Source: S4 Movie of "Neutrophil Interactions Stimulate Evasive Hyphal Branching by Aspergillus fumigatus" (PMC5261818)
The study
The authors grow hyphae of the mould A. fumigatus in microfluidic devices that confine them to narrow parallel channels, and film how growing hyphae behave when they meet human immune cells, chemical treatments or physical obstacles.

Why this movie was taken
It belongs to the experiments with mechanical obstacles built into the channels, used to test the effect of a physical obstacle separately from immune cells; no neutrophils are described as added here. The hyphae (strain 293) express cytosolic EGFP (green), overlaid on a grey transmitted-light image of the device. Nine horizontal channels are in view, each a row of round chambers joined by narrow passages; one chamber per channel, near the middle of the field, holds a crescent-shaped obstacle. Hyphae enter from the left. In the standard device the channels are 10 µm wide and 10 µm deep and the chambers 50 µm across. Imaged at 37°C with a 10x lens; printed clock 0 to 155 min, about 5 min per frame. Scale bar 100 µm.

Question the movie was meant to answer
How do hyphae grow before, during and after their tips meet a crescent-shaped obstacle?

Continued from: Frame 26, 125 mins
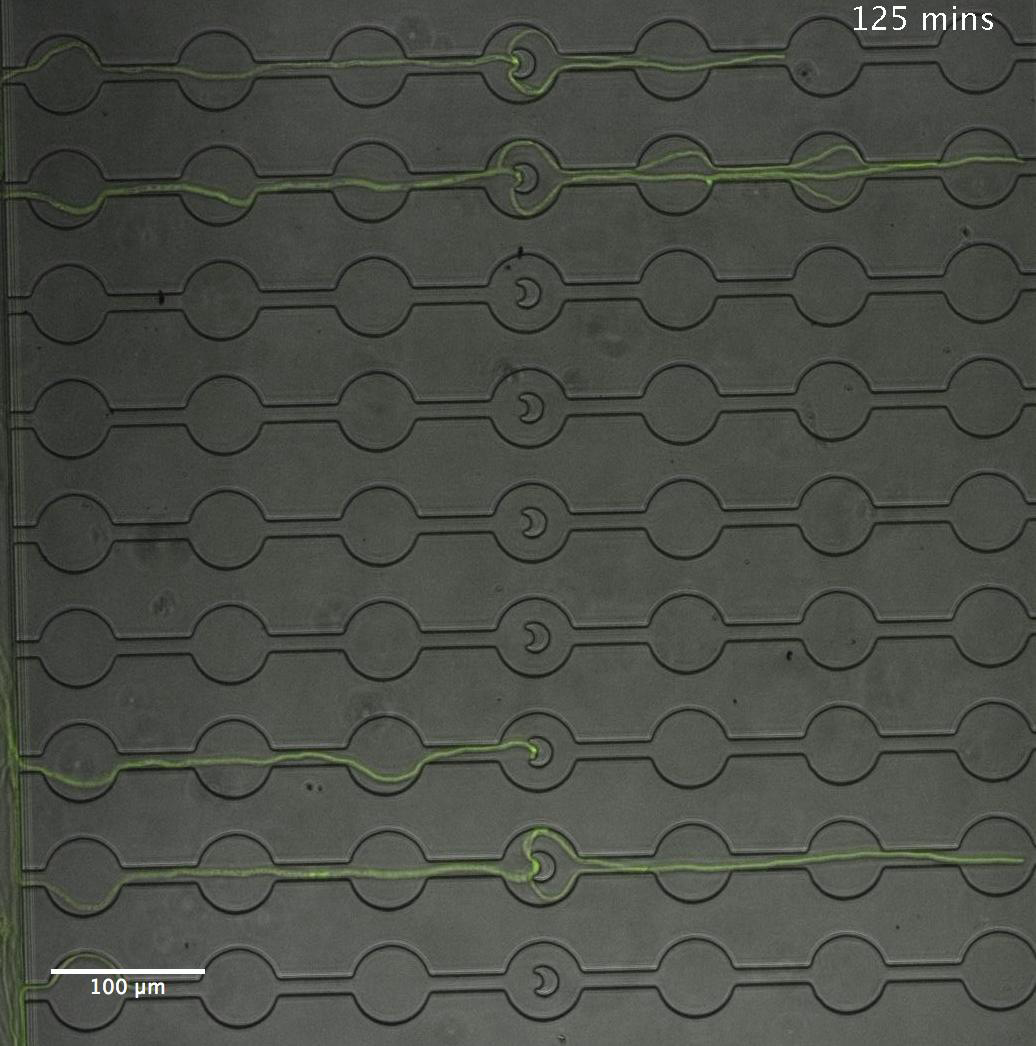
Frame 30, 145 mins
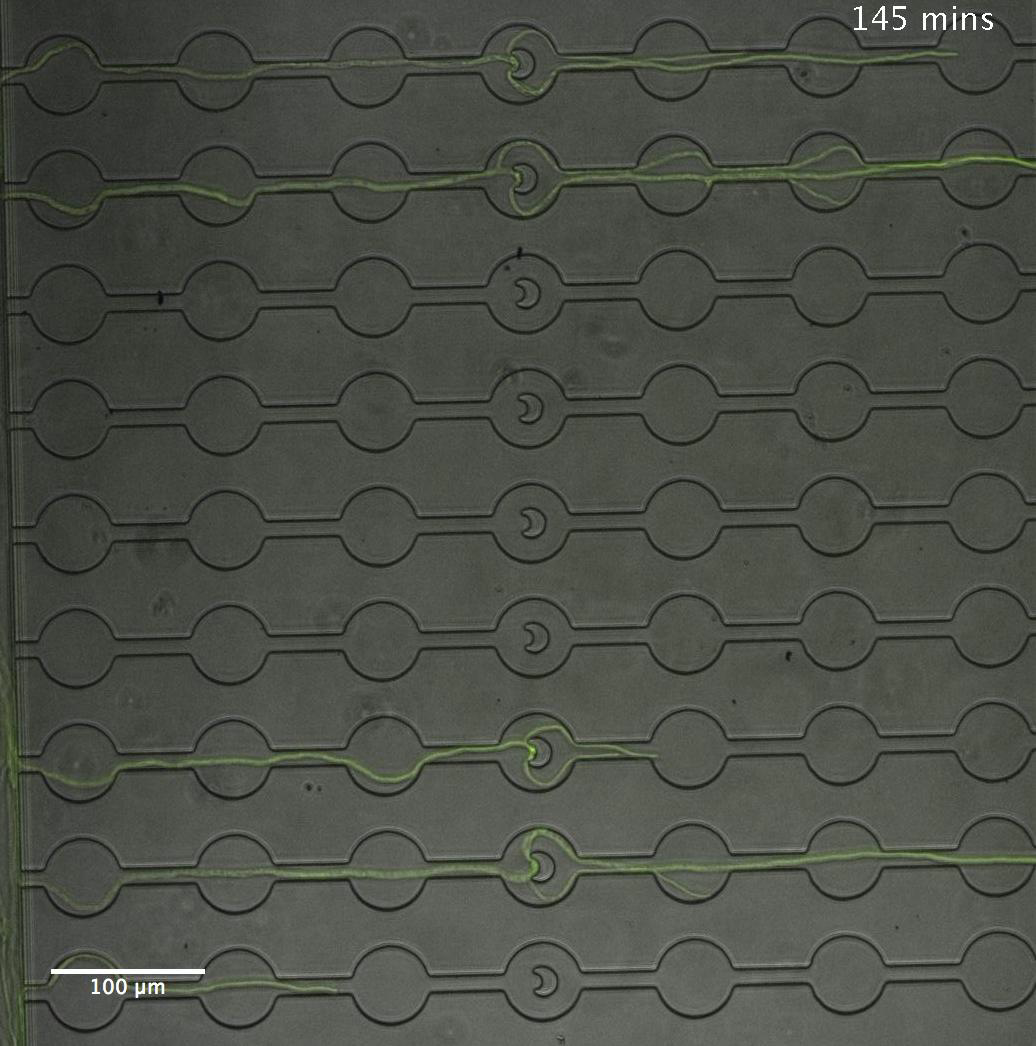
The seventh-channel hypha has completed the same escape as the other three: trapped, branched, then resumed forward growth. By 130 min, one process rose from the tube just behind the upper horn, on the outer side of the bow, and another left the hollow past the lower horn. The lower is probably the hooked apex continuing and the upper a lateral branch. Each was already roughly 12-17 µm long, so the slowdown was brief and material supply probably recovered rapidly. Chamber walls then steered both toward the shared exit. The upper branch, also the brighter and probably thicker one, leads: it crossed in front of the lower tip in the passage at about 5-6 µm/min and has reached the next chamber. So the side branch can overtake the original apex. All four crescent encounters have now sent growing tips around both sides, though the delay varied.

The ninth-channel hypha, still short of its crescent, advances at nearly 6 µm/min as one unbranched tip. The top leader gained about 110 µm while its thinner partner made about 3 µm/min, and the second- and eighth-channel leaders have left view. In the eighth channel a thin process came out by 130 min beyond the bright stretch at the passage's end. It is probably the delayed partner, although a new branch is possible.

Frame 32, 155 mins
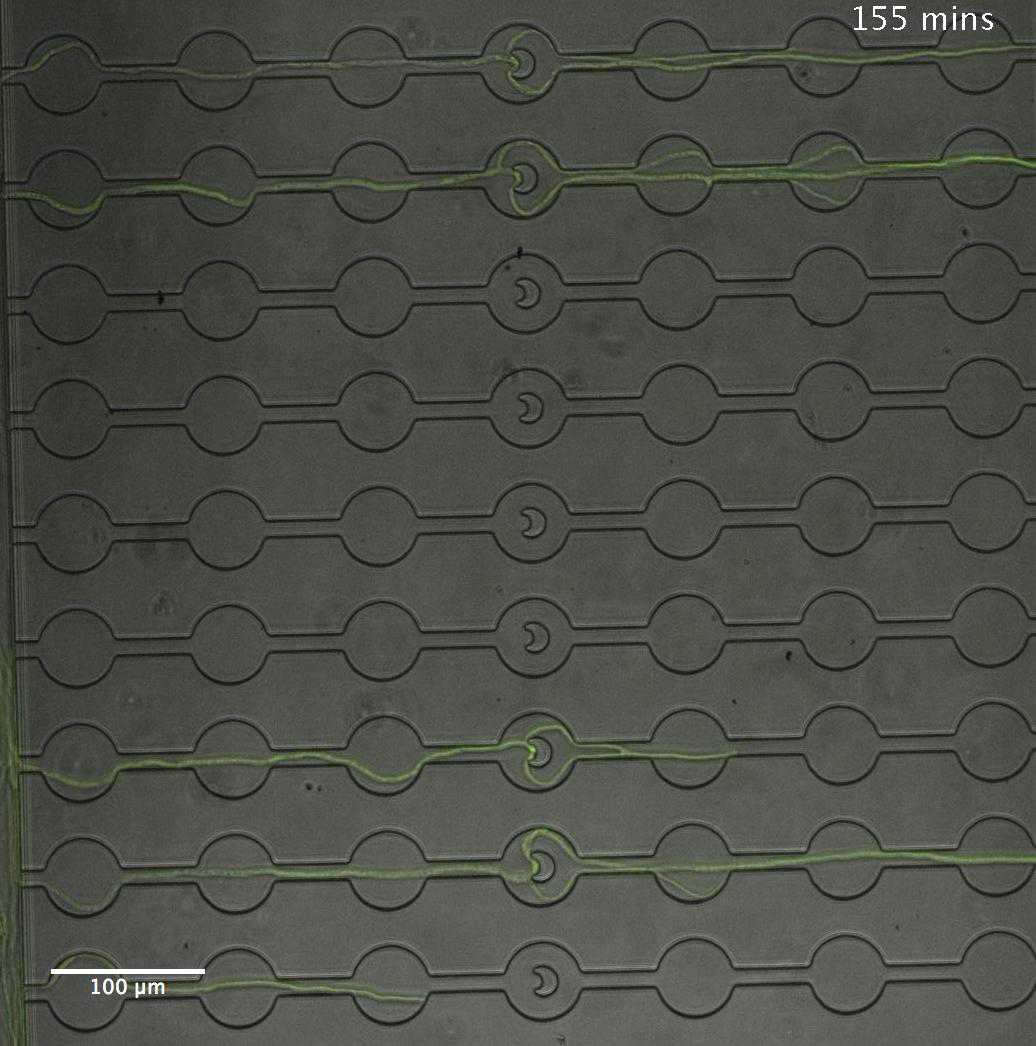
The escaped hyphae keep growing forward, with no sign of lasting damage from being trapped. The seventh-channel leader added about 52 µm, evenly over both halves of the interval, and has nearly crossed the next chamber in open space. At about 5.2 µm/min it is close to its parent's approach speed, so its vesicle supply has probably recovered. Its sister tube meets it in the passage and I cannot resolve a second tip beyond; it may run alongside, have stalled or, less likely, have fused. The eighth channel's thin process creeps along the chamber wall toward the exit, far slower than its leader did, so sister tips need not stay equal. The top leader is leaving view.

The ninth-channel hypha, not yet tested by an obstacle, gained about 57 µm, still unbranched, and has reached its third chamber's exit, about 70 µm short of its crescent.

Across the movie, hyphae approached unslowed and hooked inside the hollow while the tube behind bowed, then escaped on both sides in all four encounters. The bowing supports mechanical loading of the apex as the trigger. How the new site is chosen is unseen, because polarity machinery was never imaged.

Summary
*A. fumigatus* hyphae extend at their apices, where turgor expands new wall probably built by directed vesicle delivery; EGFP shows only the cytoplasm. From 0 to 40 min, tips grew at about 3.5-6 µm/min, ran straight through open space and turned at shallow wall contacts without visible branching. The second-channel hypha entered its crescent at 40-45 min, slowed and hooked, and by 50 min had two processes, which rounded the obstacle on opposite sides and were leaving its chamber by about 65 min. The eighth-channel hypha was trapped by 70 min, sent out one process by 75 min and, by 85 min, a second past the lower horn and a thin third beside the first. The top hypha was trapped at 75-80 min and had processes at 85 and 90 min. The seventh-channel hypha was trapped at 125 min and had two by 130 min. Each time, the tube behind the blocked apex bowed sideways by about 2-4 µm. Chamber walls steered the processes toward each exit, and leaders resumed fast growth. The ninth-channel hypha was still short of its crescent, and unbranched, at 155 min.

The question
Before contact, hyphae grow steadily as single tips and do not slow on approach (35-40, 60-65 and 115-120 min). During contact, the apex loses forward advance and hooks inside the hollow while still extending, and its tube bows (45, 70, 80 and 125 min), direct evidence that it pushes against the obstacle. Afterwards, growing tips pass the crescent on opposite sides (50-65, 85-95 and 130-145 min) and forward growth resumes. The movie answers this clearly for outward behaviour: four of four encounters. It answers only partly how branching happens. One process is probably the original apex turned aside and the other a branch just behind it; some sister tips could not be followed, and neither polarity machinery nor a same-stretch channel without a crescent was imaged. In *Neurospora*, near-perpendicular collisions dissolve the Spitzenkörper and split the apex within minutes (PMC6613077); whether that happens here is unknown. Mechanical loading is the likely cause.

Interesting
1. The second process arose on the outer side of the bowed tube, near the bow's crest, in all four encounters (above in three channels, below in the eighth). Stretched wall or membrane there might recruit polarity proteins, or that may simply be the free side. Moderate confidence: four cases at 5 min intervals. Test: add posts that stop the tube bowing, and image labelled polarity markers and vesicles.

2. Sister tips seem to share one supply. In the second channel both ran near 4 µm/min by 65 min, yet each carried only about two-thirds of the parent's EGFP per unit length, so output rose far less than tube length did. In the top, seventh and eighth channels the brighter, probably thicker sister led; in the seventh it was the side branch. Low to moderate confidence, because brightness is a rough guide to volume and tubes overlap. Test: laser-ablate the leader and see whether its sister thickens and accelerates.

3. A second-channel tip slowed at a chamber exit corner at 85 min, left a bright EGFP spot, and a third tip came out of the next passage by 105 min. Even a corner might trap an apex long enough to seed a delayed branch. Low confidence, since the branch origin was unresolved. Test: film such corners at high magnification with labelled Spitzenkörper and septa, varying corner angle.

